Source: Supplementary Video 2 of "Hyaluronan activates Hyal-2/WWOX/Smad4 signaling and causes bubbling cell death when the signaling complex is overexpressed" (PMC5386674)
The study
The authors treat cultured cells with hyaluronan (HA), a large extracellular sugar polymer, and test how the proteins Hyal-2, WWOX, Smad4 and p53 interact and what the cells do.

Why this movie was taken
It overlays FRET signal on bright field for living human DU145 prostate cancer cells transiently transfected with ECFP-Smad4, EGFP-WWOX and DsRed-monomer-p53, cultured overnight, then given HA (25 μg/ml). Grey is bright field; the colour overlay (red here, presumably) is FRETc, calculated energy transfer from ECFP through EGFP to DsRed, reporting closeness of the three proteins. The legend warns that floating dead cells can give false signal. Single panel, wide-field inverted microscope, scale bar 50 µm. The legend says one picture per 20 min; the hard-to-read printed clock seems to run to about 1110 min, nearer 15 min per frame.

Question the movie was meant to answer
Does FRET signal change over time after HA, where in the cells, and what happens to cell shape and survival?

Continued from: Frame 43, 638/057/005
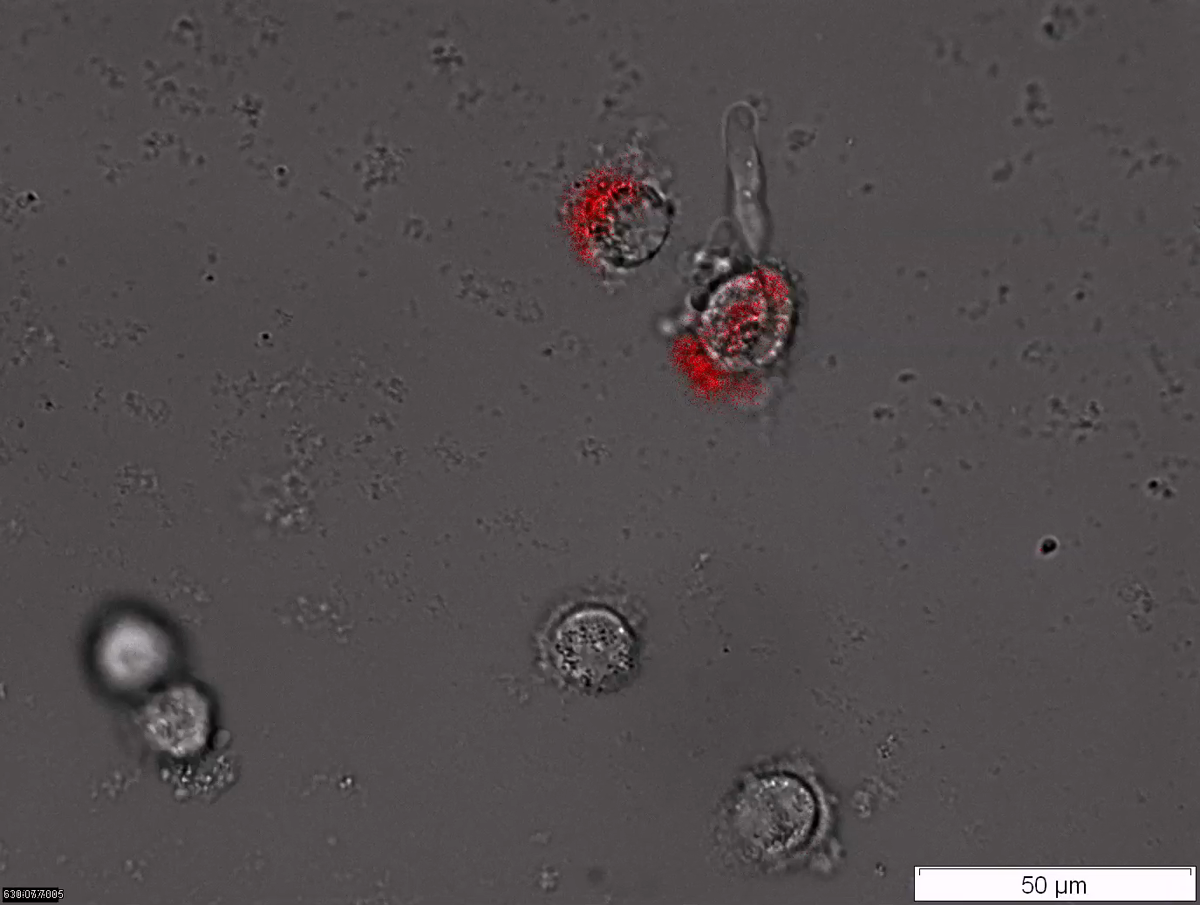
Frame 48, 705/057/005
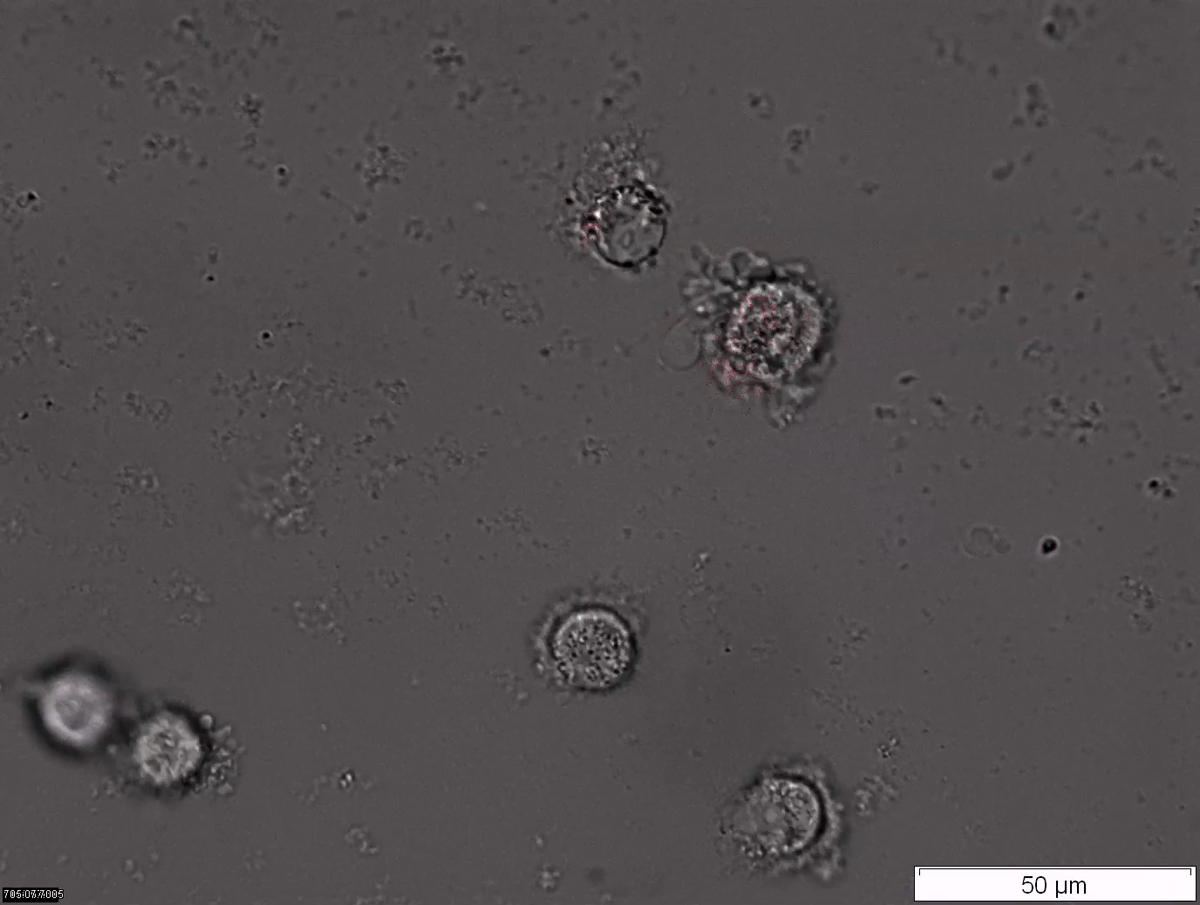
The two formerly touching cells probably keep Smad4-WWOX-p53 proximity throughout, although they are now apart. In the overlay, FRETc is strong in both, almost vanishes at 660 min, returns strongly one frame later, then drops to traces beside the smaller cell's granules and in the larger cell's body and outer margin. The FRETc-only record of the same experiment shows no such drops: both cells stay lit at 660, 690 and 705 min. These losses are therefore display dropouts, not complexes coming apart.

The larger cell withdraws its long finger within one frame, blebs, then extends a new one about 20 µm long from a different side. That finger lasts about two frames before blebs surround the cell, including a thin, clear one. The weak cortical site therefore probably moves. The dropouts leave no fair way to match finger growth to FRETc strength.

The raised stacked cell comes into sharper focus, probably settling, and forms a small bleb while staying beside its partner.

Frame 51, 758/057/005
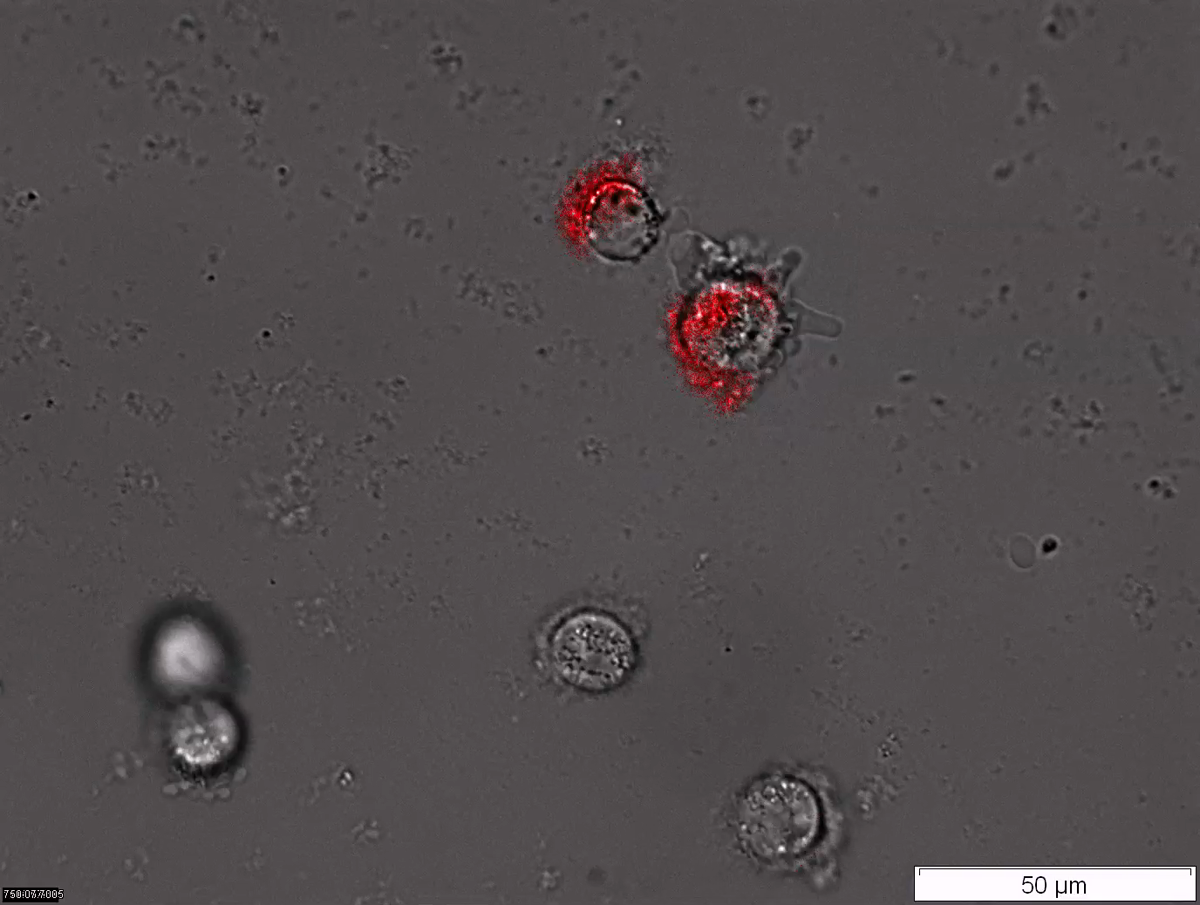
The formerly touching cells keep Smad4-WWOX-p53 proximity in familiar regions: the smaller cell's granule-rich side and the larger cell's body and outer margin. The overlay shows FRETc rising modestly, then jumping in both within one frame, but the FRETc-only record of the same cells is strong throughout and rises far less, so most of the jump is recovery of the display. In the smaller cell, signal extends beyond the smooth dome into surrounding granular material, which could be spread cytoplasm or shed debris.

The larger cell swells large, clear blebs toward its neighbour, which then shrink as it shifts back toward that cell and extends a roughly 10 µm finger from its free side. These protrusions lack FRETc; perhaps they are too thin, or the complexes stay with the granular cytoplasm.

The raised stacked cell tapers, rounds and blurs while swinging around its partner. The partner also moves, yet the bleb cluster stays nearly fixed, supporting an anchored pivot. The formerly linked cells remain attached and signal-free.

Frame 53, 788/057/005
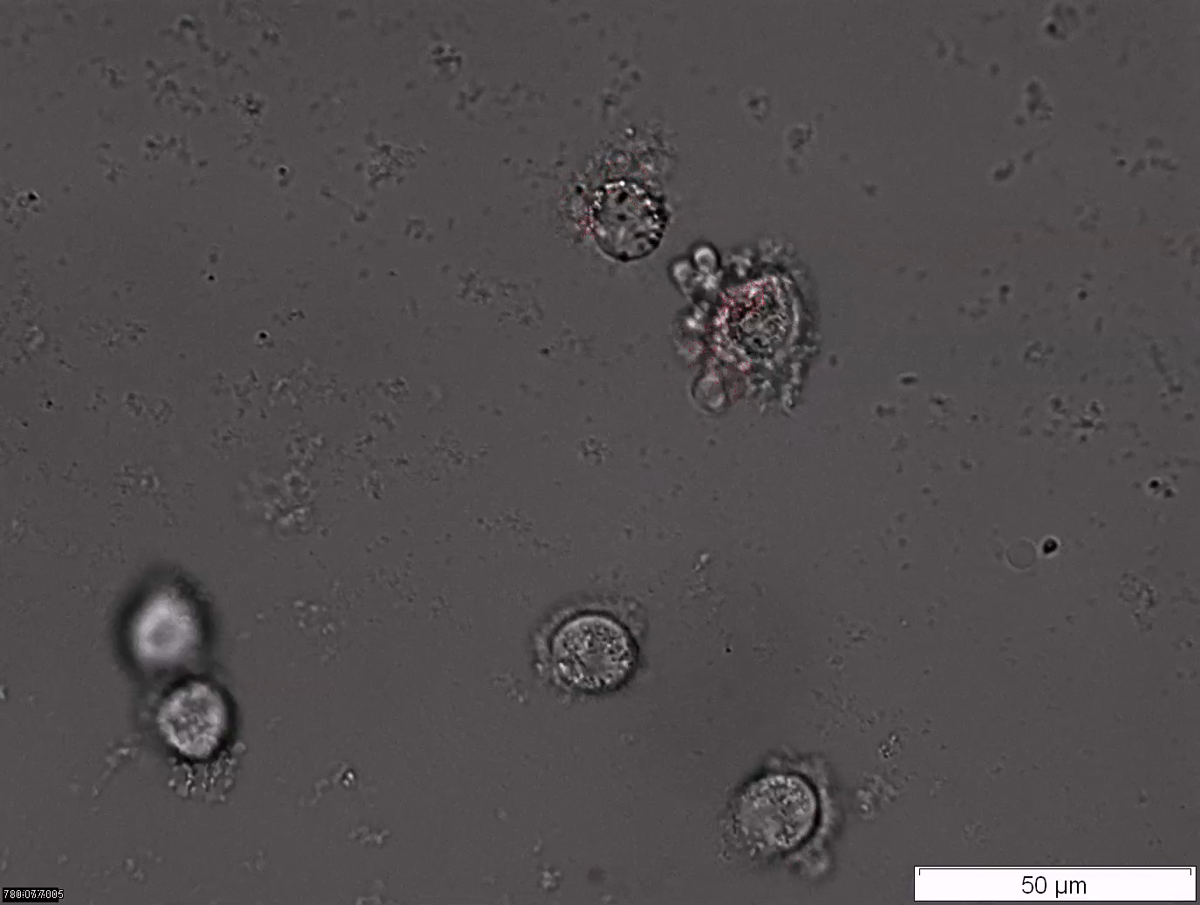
The two formerly touching cells appear to lose most Smad4-WWOX-p53 proximity again, in two steps, leaving traces beside the smaller cell and in the larger cell's body. The FRETc-only record of the same experiment keeps both cells strongly lit at 765 and 780 min, so the overlay has faded while the proteins stay close. The granular material around the smaller cell also remains.

The larger cell's free-side finger gives way to a rounded bleb beside a separate, clear vesicle, perhaps its pinched-off tip. A raised, blurred finger just over 10 µm long appears on another side and is gone a frame later, as blebs crowd around the cell. The smaller cell's clear dome fills with dark granules, probably as its contents redistribute or the cell rolls.

The raised stacked cell leans over its partner, then swings away. The partner follows, exposing short, beaded strands to the nearly fixed bleb cluster. These resemble retraction fibres, strengthening the anchored-pivot reading. The formerly linked cells remain attached and signal-free.

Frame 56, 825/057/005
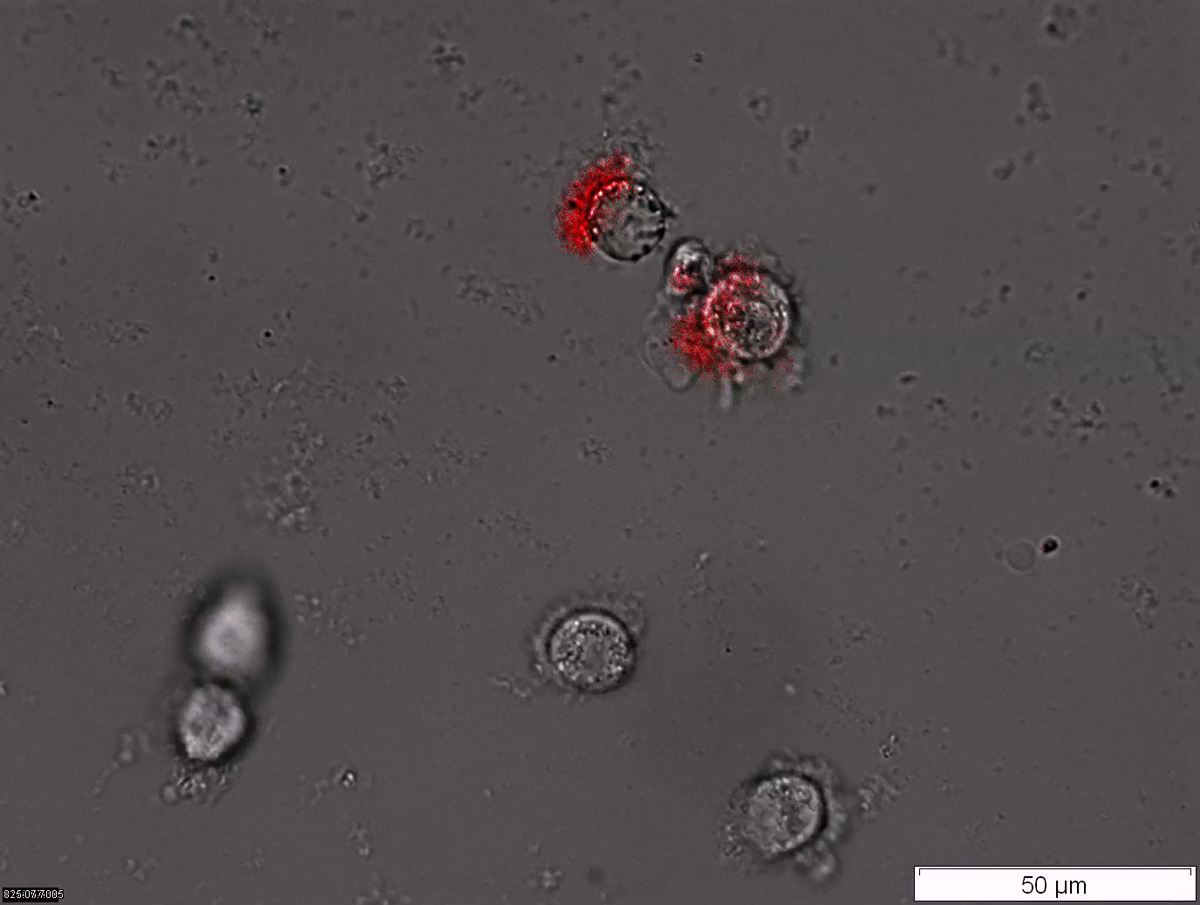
The two formerly touching cells again display strong Smad4-WWOX-p53 proximity together, within one frame, and keep it with modest changes. FRETc returns to the granular material beside the smaller cell and to the larger cell's body and outer margin. The FRETc-only record of the same cells never lost it, so the tagged proteins stayed close and the display, not the complexes, recovered.

The larger cell inflates a rounded bulge, roughly 10 µm wide, toward its neighbour, with granules and FRETc inside. A thin-walled, clear bleb about 13 µm long shows almost none and has mostly collapsed a frame later. Signal probably follows granular cytoplasm into the bulge and is missing from clear, fluid-filled blebs, although overlap is possible. The larger cell then rounds up, while the smaller regains its clear dome.

The raised stacked cell again leans over its partner and swings off, with the bleb cluster staying close to its anchor. The formerly linked cells remain attached and essentially signal-free.

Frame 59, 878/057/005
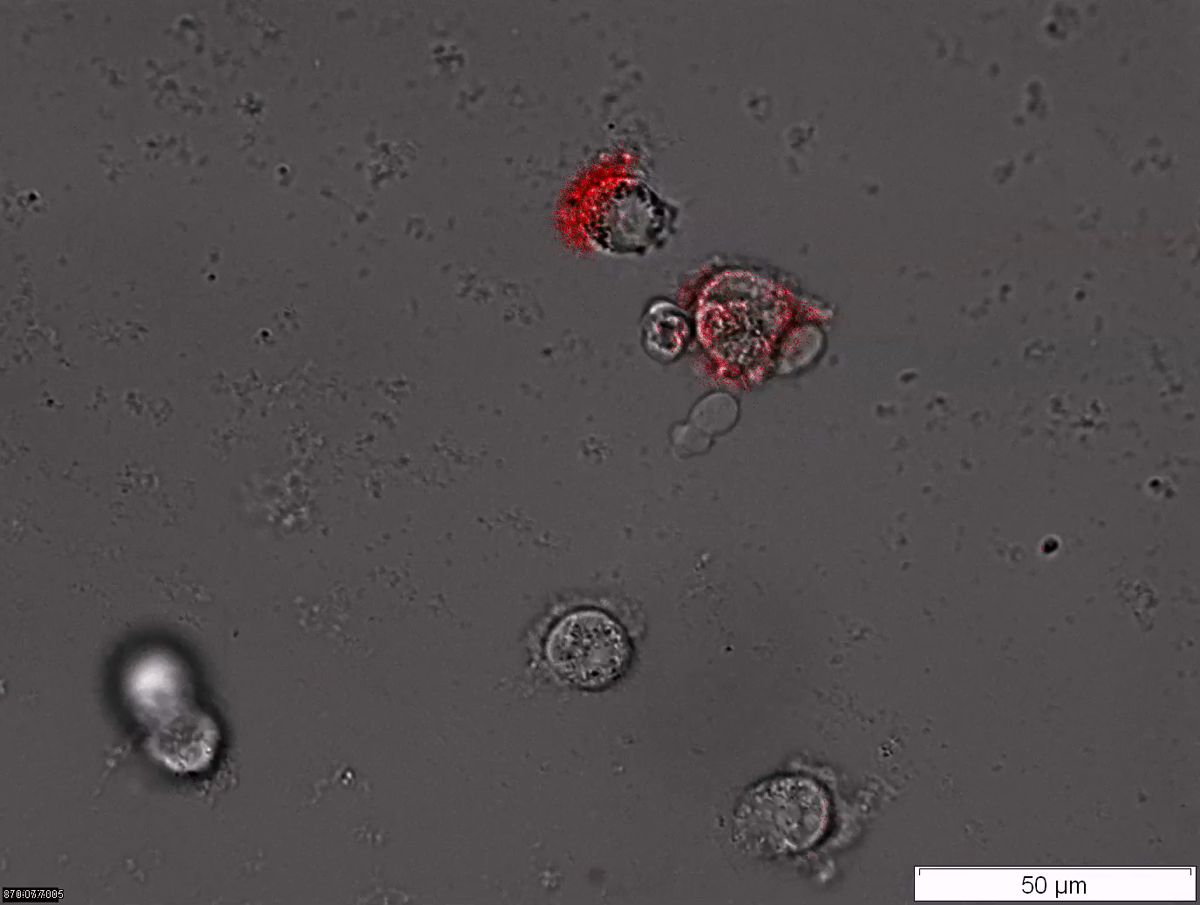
The larger FRETc-positive cell is probably pinching off part of its cytoplasm. Its granular bulge stretches, narrows to a slim neck, then becomes a rounded body about 10 µm wide that keeps traces of FRETc, so some tagged protein probably went with it. This resembles formation of an apoptotic body, but a tethered bleb could look the same. Beside it, a clear, two-lobed bleb or vesicle about 15 µm long appears in the last frame with no obvious link to the cell, and another clear bleb swells on the opposite side; both are nearly FRETc-free.

Smad4-WWOX-p53 proximity persists in both cells without another shared dip. In the larger cell, the patch on the neighbour-facing side gives way to signal around the body and in a pointed process opposite. The bulge and process shift the same way around the cell, so it may be rolling. The smaller cell keeps its crescent while its clear dome fills with granules and roughens.

One formerly linked cell now gains a first, very thin FRETc crescent along the edge facing its flattened, granular margin. It is faint enough to be edge background, so complex assembly there is uncertain. Its sister stays dark. The stacked pair still swings between its bleb cluster and beaded strand.

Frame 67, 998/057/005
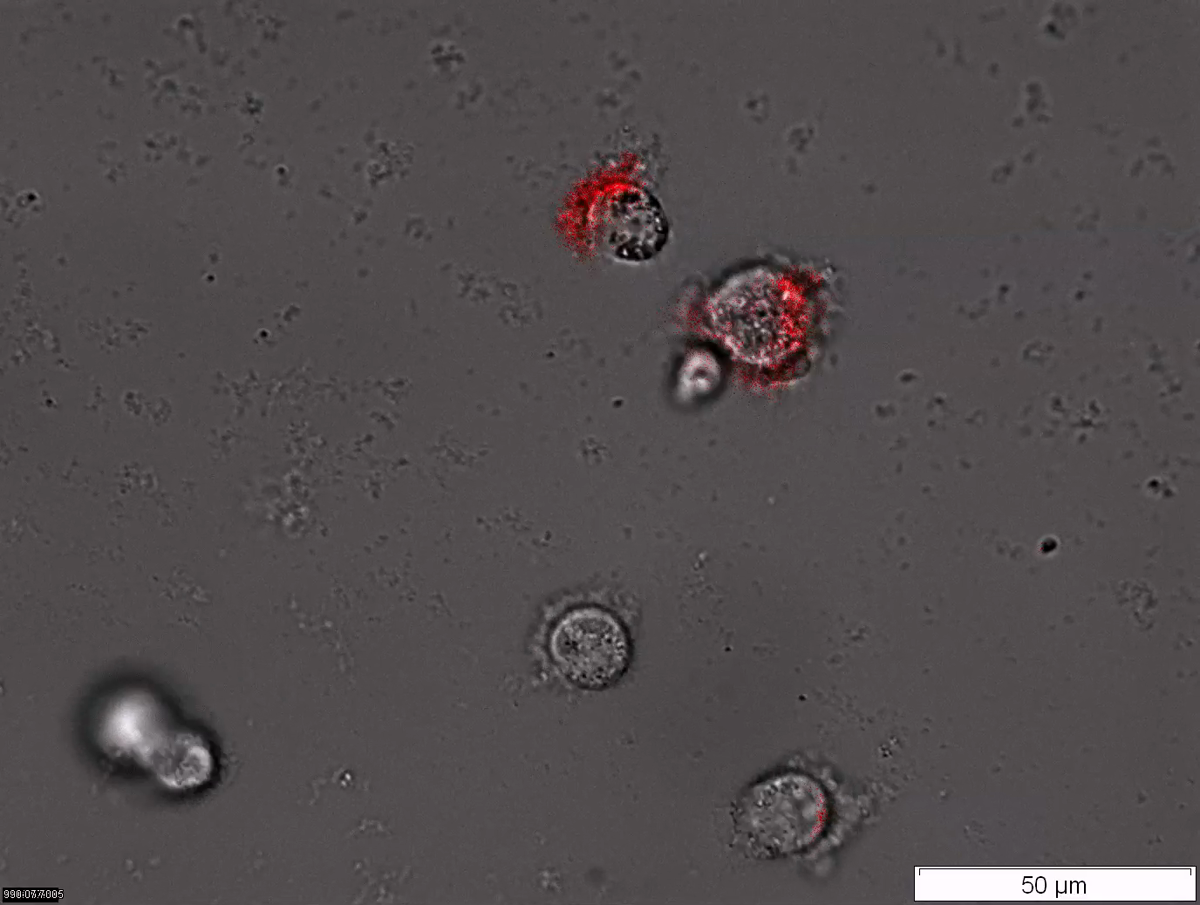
A third cell may be bringing Smad4, WWOX and p53 close together. The thin FRETc crescent on one formerly linked cell strengthens along the edge facing its flattened, granular margin, while its sister stays dark in the overlay. Late complex assembly or accumulating reporter could explain this, but so could edge background. The two strong cells nearly lose FRETc at 885 and 975 min and recover in the same regions; the crescent stays visible through both. The FRETc-only record of the same experiment keeps all three cells lit at those times, so both losses are display dropouts.

The rounded body stays beside the larger cell and shifts around its edge, so a tether now looks more likely than release. This cell also forms a large curved bleb, then a thin clear one, then a spotted finger about 20 µm long, all gone by the end. Its cortex is still failing and recovering. The smaller cell's outline smooths again.

The stacked pair stays joined; the attached partner looks smaller at the end, from contraction or tilt.

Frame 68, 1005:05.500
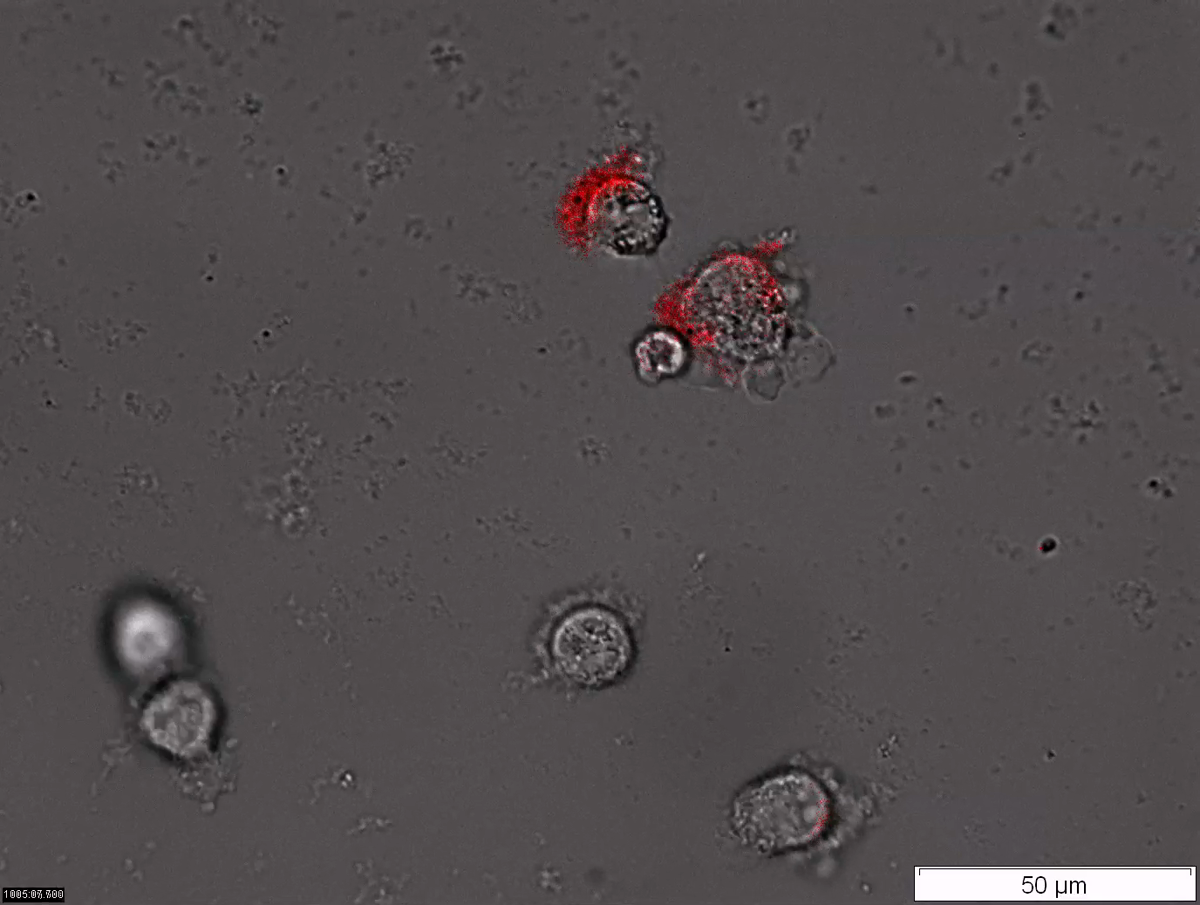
The larger FRETc-positive cell probably rolls or reorganises its cytoplasm: within one frame, its strongest Smad4-WWOX-p53 proximity signal shifts from the side away from the rounded body to the side beside it, with more along the upper margin and in a small pointed process. Such a rapid switch more likely reflects moving cytoplasm or changing tilt than complexes rebuilt in place. Thin-walled, clear blebs, the largest about 8 µm wide, swell on the opposite side almost without FRETc, so its cortex is still failing locally. The rounded body moves with the cell and comes into focus, supporting a tether, and keeps traces of signal.

The smaller cell keeps its strong crescent. The third cell's thin edge signal persists but is fainter, so complex assembly there remains uncertain.

The raised stacked cell swings around its partner, which regains its broader outline and again exposes the bleb cluster and beaded strand. The earlier shrinkage was therefore probably tilt or overlap, not lasting contraction.

